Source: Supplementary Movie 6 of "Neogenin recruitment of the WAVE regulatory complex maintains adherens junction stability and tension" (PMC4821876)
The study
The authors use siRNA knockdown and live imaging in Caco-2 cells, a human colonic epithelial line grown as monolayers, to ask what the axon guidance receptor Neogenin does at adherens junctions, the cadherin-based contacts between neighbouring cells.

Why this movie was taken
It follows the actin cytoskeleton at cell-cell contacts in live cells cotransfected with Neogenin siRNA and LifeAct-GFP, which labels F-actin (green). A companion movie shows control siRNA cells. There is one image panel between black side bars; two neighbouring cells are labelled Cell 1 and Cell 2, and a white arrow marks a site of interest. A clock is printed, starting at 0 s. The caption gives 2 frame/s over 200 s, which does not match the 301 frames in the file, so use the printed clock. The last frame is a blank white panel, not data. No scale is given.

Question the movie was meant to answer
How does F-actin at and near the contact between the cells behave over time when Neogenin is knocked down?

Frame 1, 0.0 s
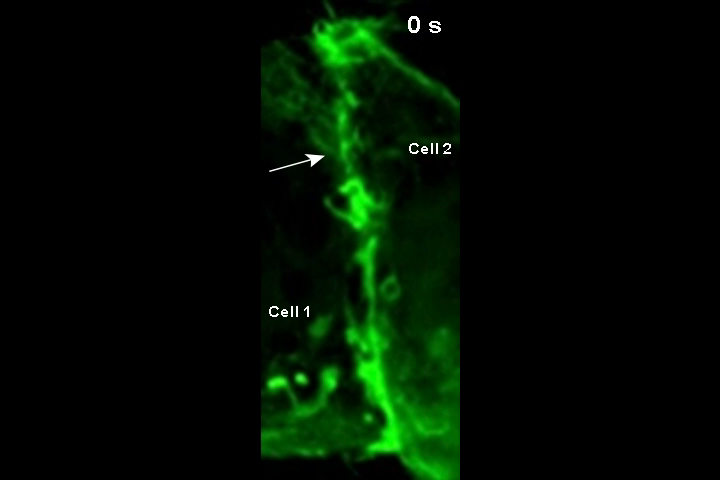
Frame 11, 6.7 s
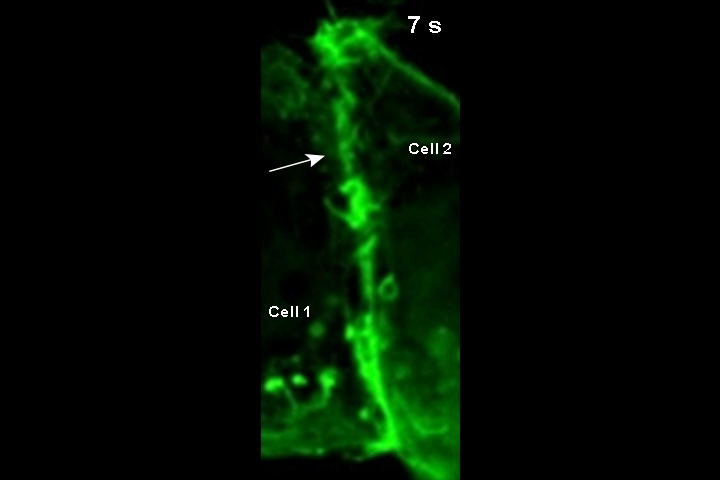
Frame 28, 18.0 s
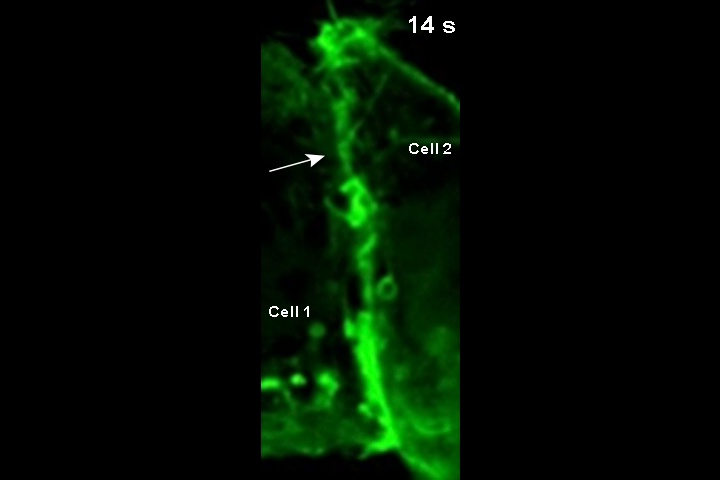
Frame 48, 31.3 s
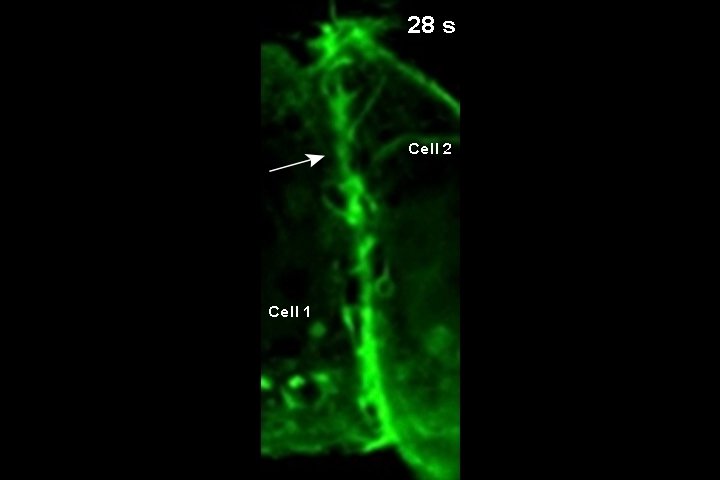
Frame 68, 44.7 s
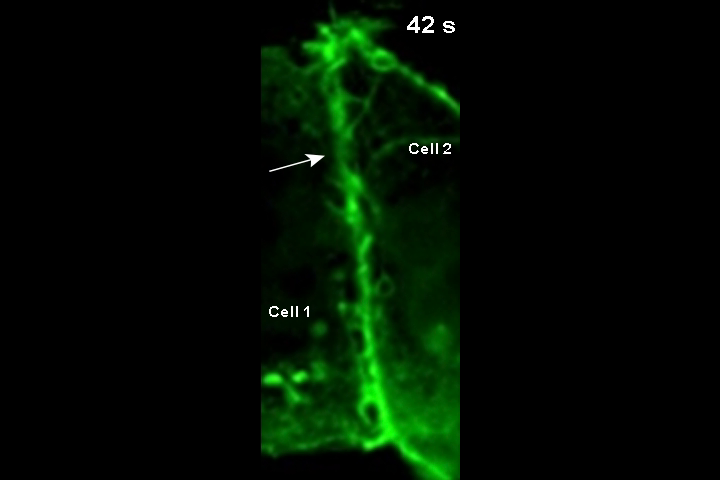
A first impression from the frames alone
A pre-existing pocket gains an actin ring, fills inward, then shrinks in place: a possible bleb-like cycle at a cell-cell contact. Seen: the kymograph shows a dark interval between two faint walls from 0 s. Its far wall dims and the dark interval widens slightly before a closed ring appears abruptly at 84 s with a similar diameter. The ring thickens at 91-98 s, is filled by 105-112 s, plateaus, then shrinks gradually to 203 s without leaving the border. Known: blebs elsewhere expand with little actin, then rebuild a cortex and retract. Inference: a membrane bulge, possibly one cell pushing into its neighbour, may be re-corticated and contracted. This would be a local failure and repair of junctional cortex, which differs from simple disassembly after Neogenin loss. Complete filling is unusual for a thin bleb cortex, so an actin-packed endocytic or trans-endocytic invagination remains an alternative. One event only.

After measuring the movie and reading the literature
Actin ring brightens at a weakened cell border
At one border between two Neogenin-depleted gut cells, a dark pocket gained a ring of actin within one 7-second step, looked like a solid bright spot about 20 seconds later and then faded or shrank in place; it may be actin recovery on one of the membrane blebs the authors already described, but this was one event and no membrane marker was imaged.

Cells in a sheet hold their borders straight with a contractile actin belt. When the belt weakens, membrane can bulge at the border as a bleb: it starts with little actin, rebuilds an actin cortex and then retracts. Does Movie 6 catch this at a junction lacking Neogenin?

First, the limits. This is one event, and two other rings in the same movie did not fill in place. No membrane marker, myosin marker or z-stack exists for this site, so bleb identity and ownership are untested. From 105 s centre and rim both sit at the display ceiling, so complete filling and the plateau cannot be claimed. The later narrowing from 33 to 21 pixels is matched about equally well by a spot of constant width that dims; contraction is possible but not shown.

What is seen is solid but smaller. The movie contains 30 distinct images about 7 s apart. A dark pocket sits on the Cell 1 side from the start. At 84 s a closed ring is there; by 98 s centre and wall have brightened 2.6-2.8 fold at a width of 28-30 pixels, and the centre catches up partly with the ring, from 0.55 to 0.85 of it. The rest of the field shows no focus jump. An unchanged shell moving through focus would dim as it became solid. Local actin gain is therefore very likely.

The companion movies give context. In the one knockdown membrane movie, hollow bulges appear and disappear along the contact. The two control movies show no such cycle by eye. With one field each, no Neogenin effect on this event can be claimed. The paper itself reports "rapid extrusion and collapse" of bleb-like structures, and the timing resembles published bleb behaviour. I put actin recovery on a junctional bleb or bleb-like invagination at about 55%.

The main rival, about 28%, is an actin coat on an internalizing compartment. The ring on the Cell 2 side fades and returns at nearly the same place without filling, as repeated coating would, and the pocket's long dark phase of at least 77 s also fits a persistent compartment.

The authors describe Movie 6 only as thinning actin, and the figures viewed do not plot actin on a bulge (supplement legends). The blebs are theirs; what remains is one undescribed actin sequence of a familiar kind. Unclipped raw data would settle filling and dimming; a two-colour mosaic stack would show which cell owns the bulge.

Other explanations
1. Actin coat assembling and disassembling on an endocytic, trans-endocytic or macropinocytic compartment, about 28%. For: long-lived rounded dark pocket; a second hollow ring on the Cell 2 side (x 385, y 290) fades to 20 by 84 s and returns at nearly the same place and size (121 at 140 s) without filling, like repeated coating of a persistent compartment. Against: the event never leaves the border; no cargo or membrane marker; the paper reports reduced E-cadherin internalization after knockdown.
2. Actin-rich junctional protrusion or interdigitation seen end-on, about 8%. For: such LifeAct protrusions occur at MDCK junctions (PMC10173786). Against: they depend on WAVE2/Arp2/3, which the source paper finds reduced at the junction; a closed hollow ring is a poor match.
3. Unchanged hollow shell moving through focus, about 5%. For: width would stay similar while the centre fills. Against: in the same model the peak falls (0.41 to 0.23), while the left wall here rises from 79 to above 250; field sharpness is smooth. z motion combined with actin gain, or z motion during the loss phase, is not excluded.
4. Decoding or splice artefact, about 2%: against it, checks. Display clipping does create the "solid" plateau.
5. Something else, about 2%.

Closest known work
Nearest, opened: PMC4821876 (source). Same knockdown, same junctional blebs with extrusion and collapse. Left as new: only one LifeAct time course of a ring brightening to a solid-looking spot and being lost.
PMC4632591 (opened by passages): bleb model; its background gives expansion 10-30 s, cortex reform, retraction 1-2 min with possible thickening. Same order and timescale; differs in being free-surface, modelled blebs.
PMC10173786 (opened by passages): LifeAct movies of WAVE2/Arp2/3-dependent lamellipodia-like protrusions at MDCK junctions; same site and probe, different shape, unperturbed cells.
PMC8593688 (opened by passages): LifeAct-outlined F-actin shell on an invagination made by a neighbouring cell's protrusion; similar geometry, but infection-driven.
PMC2064524 (Charras 2006, primary bleb cortex paper): tried in a check, not available, not read.
Abstract openings only: PMC9944300 (inverse bleb model), PMC10399049 (actin in gap-junction endocytosis), PMC5483015 (actin shell round a compartment).

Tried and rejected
Automatic ring detector: it scored printed labels and meshwork holes in the LifeAct movies, control and knockdown, so its counts were discarded; absence in controls therefore rests on viewing. Lower-contact ring (x 372, y 411, clear at 28-49 s) as a second full cycle: a bright clump at the contact replaces it after 56 s without visible filling in place. Pure focus shift rejected for the onset. Contraction from threshold area rejected as proof. Searches for Rho flares and junctional Rho repair returned no direct match. Movies 3 and 4 not opened (E-cadherin ablation, no actin).

